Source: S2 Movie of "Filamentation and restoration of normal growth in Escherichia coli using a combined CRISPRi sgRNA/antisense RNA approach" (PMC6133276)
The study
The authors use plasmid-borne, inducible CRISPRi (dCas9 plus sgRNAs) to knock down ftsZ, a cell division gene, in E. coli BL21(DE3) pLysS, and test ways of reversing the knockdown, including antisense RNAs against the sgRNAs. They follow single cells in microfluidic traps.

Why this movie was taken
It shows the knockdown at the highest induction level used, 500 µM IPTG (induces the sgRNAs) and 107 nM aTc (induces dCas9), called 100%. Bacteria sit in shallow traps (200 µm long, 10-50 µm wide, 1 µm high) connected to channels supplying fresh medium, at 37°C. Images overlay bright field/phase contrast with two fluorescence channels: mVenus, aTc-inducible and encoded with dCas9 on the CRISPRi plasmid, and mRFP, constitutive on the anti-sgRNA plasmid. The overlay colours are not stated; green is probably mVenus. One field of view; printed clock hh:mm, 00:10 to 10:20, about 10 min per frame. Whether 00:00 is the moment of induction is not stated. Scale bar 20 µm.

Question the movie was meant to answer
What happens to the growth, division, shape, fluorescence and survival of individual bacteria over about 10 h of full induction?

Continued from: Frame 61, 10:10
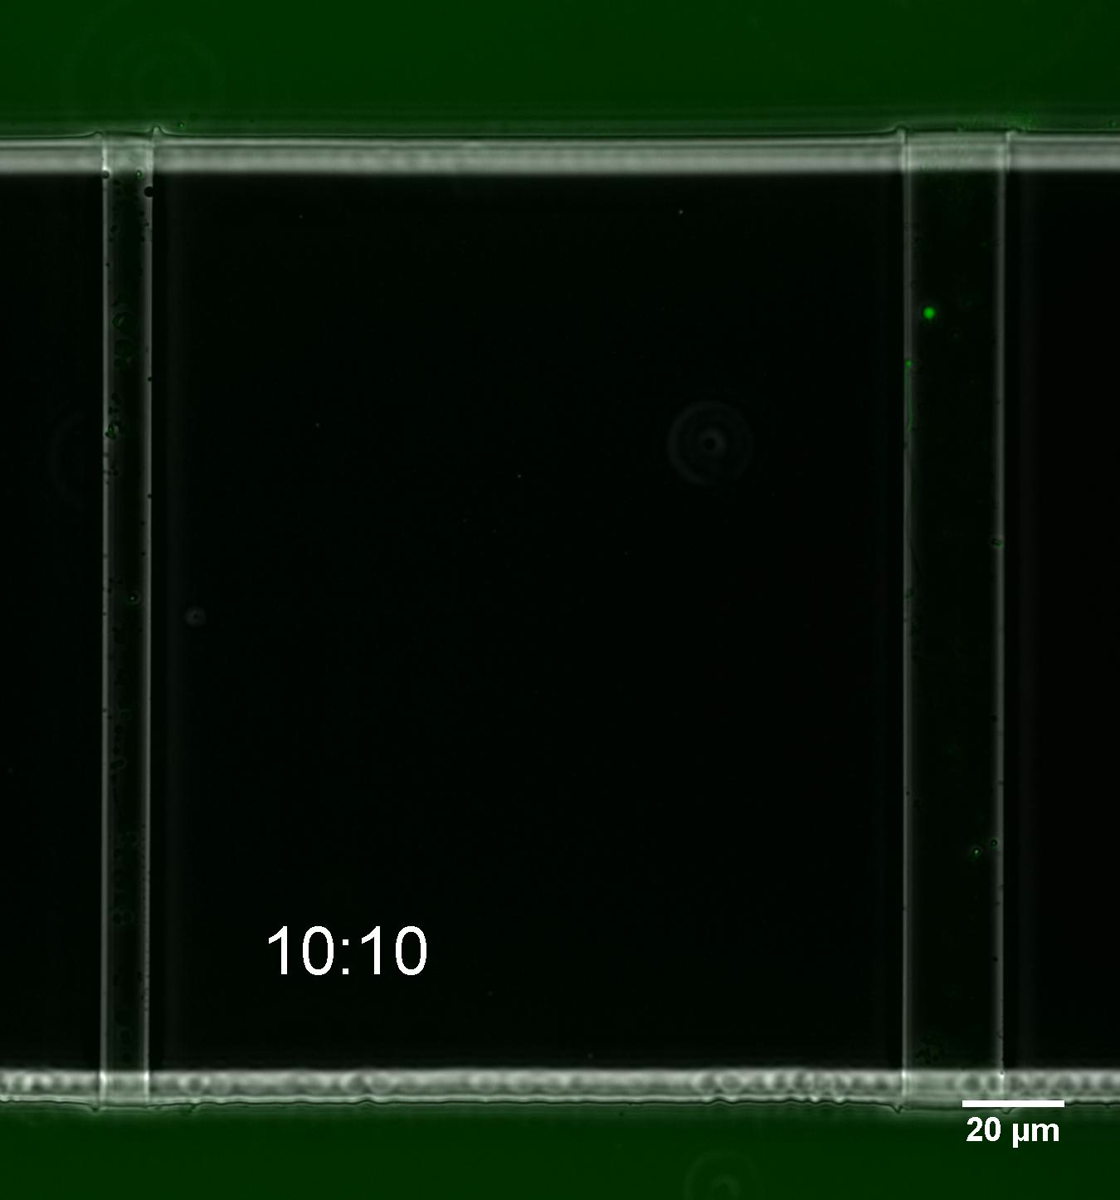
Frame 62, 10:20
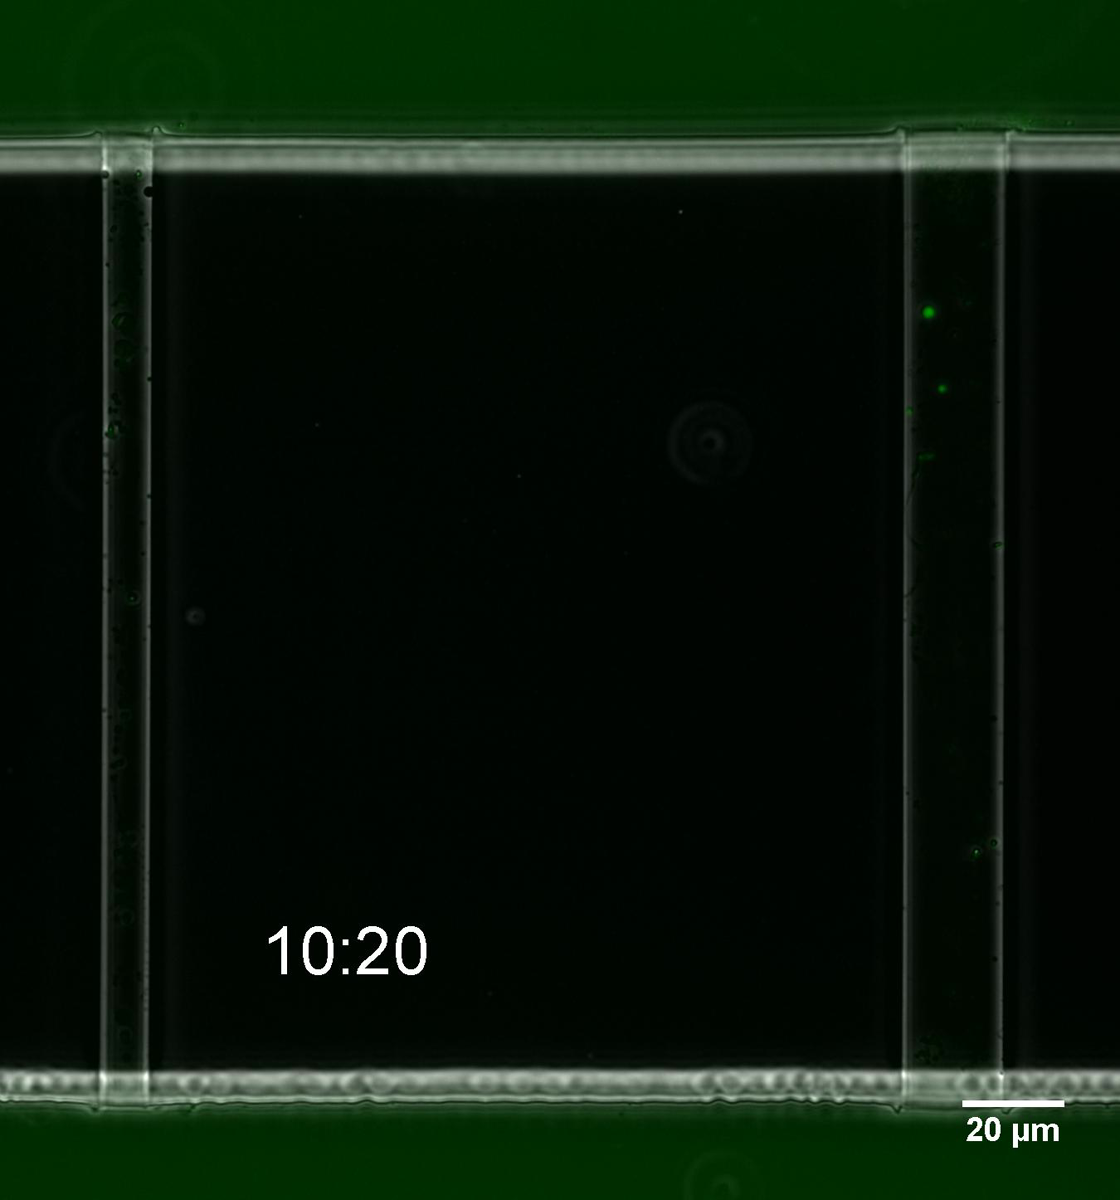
The last filament's remains are still breaking up, with no sign of recovery. The round body, about 2 µm wide, keeps its size, place and probable mVenus, so a sealed membrane probably still holds protein inside. It neither elongates nor buds, and retained fluorescence does not show that it is alive.

The thread along the wall, which already ended in a small bead at 10:10, has shortened further, and its bead now lies deeper in the trap. A second, smaller glowing body has appeared off the wall, about 15 µm further in than the round one, with a dim streak roughly 3 µm long beyond it. These are probably pieces of the dead filament's envelope, a retracting membrane thread that pinches off vesicles, though debris or a small cell drifting in cannot be excluded from one frame. The narrow trap shows no new growth.

The movie therefore ends with no intact filament in view. Full induction let cells grow for hours without releasing daughters, but those that stayed in view did not survive. Uninduced cells filmed separately kept dividing, though only for about three and a half hours, so they are no control for the late deaths.

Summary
E. coli normally elongates by inserting wall along its sides and divides when an FtsZ ring builds a septum at midcell. Here dCas9 and sgRNAs should block ftsZ transcription, so existing FtsZ is probably diluted by growth. At 00:10 about ten cells, mostly 2–4 µm long, already carry the probable mVenus signal. The tracked rods then lengthen without releasing daughters, doubling about every 40 minutes around 02:00–02:50 and mostly every 50–55 minutes by 04:10–04:50, when several approach or exceed 150 µm and extend into the supply channels. mVenus stays bright, so synthesis keeps pace with growth. The longest filament slows from about 04:10 and others from about 05:20, unequally, until growth almost stops by 07:30. Filaments are lost from about 04:50 onward: some fade in place to ghosts, suggesting envelope failure, while others vanish, perhaps washed out. The last is lost in stages from 09:30, and by 10:20 only small glowing remnants remain.

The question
The movie answers this partly. It clearly shows growth without completed division: short rods at 00:10 become tens of micrometres long by 02:50 and very long filaments by 04:50, with no separated daughters. Uninduced cells in the study's companion film instead divide repeatedly and fill their trap within about 3.5 h, so trapping and that imaging alone do not block division. Filaments stay narrow. Probable mVenus remains bright during growth, then dims before or during several losses; mRFP cannot be assessed reliably. Survival is poor: the 04:50 and 07:30 ghosts support lysis, and 10:20 shows no intact filament. However, some cells left view with unknown fates, including one filament by 03:00. The uninduced film is too short to control for the late deaths, and without non-targeting sgRNAs or FtsZ measurements, filamentation and death cannot be assigned specifically to ftsZ silencing rather than dCas9 burden or SOS, nor the deaths separated from light damage.

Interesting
1. Filaments sharing medium stall at different times, most before they are lost. This could mean cell-specific burden, damage or a limit in very long cells. I am confident of the slowing, not its cause. Non-targeting sgRNA controls and growth-rate measurements at different inducer and light doses would help.

2. Two kinds of dark gap appear. Wide ones open and close within 10–20 minutes shortly before a filament dies (04:10–04:20, 09:20), probably cytoplasm retracting as turgor falls. Narrow ones persist: one notch lasts from 04:00 to 09:30, develops a brightness step across it, and is exactly where the outer part is lost, so it was probably a closed septum without separation. I am fairly confident of the notch as a barrier, less so of the turgor explanation. Photobleaching one side (FLIP), with membrane, wall and FtsZ labels, and a small osmotic shift would test these.

3. Round glowing bodies appear after the last filament breaks up (10:00–10:20), while a thread of remnant shortens. They could be resealed membrane or spheroplast-like remnants; drifting debris is possible, and I am unsure. Membrane dye, propidium iodide, a membrane-potential dye and longer imaging after inducer removal would test sealing and viability.

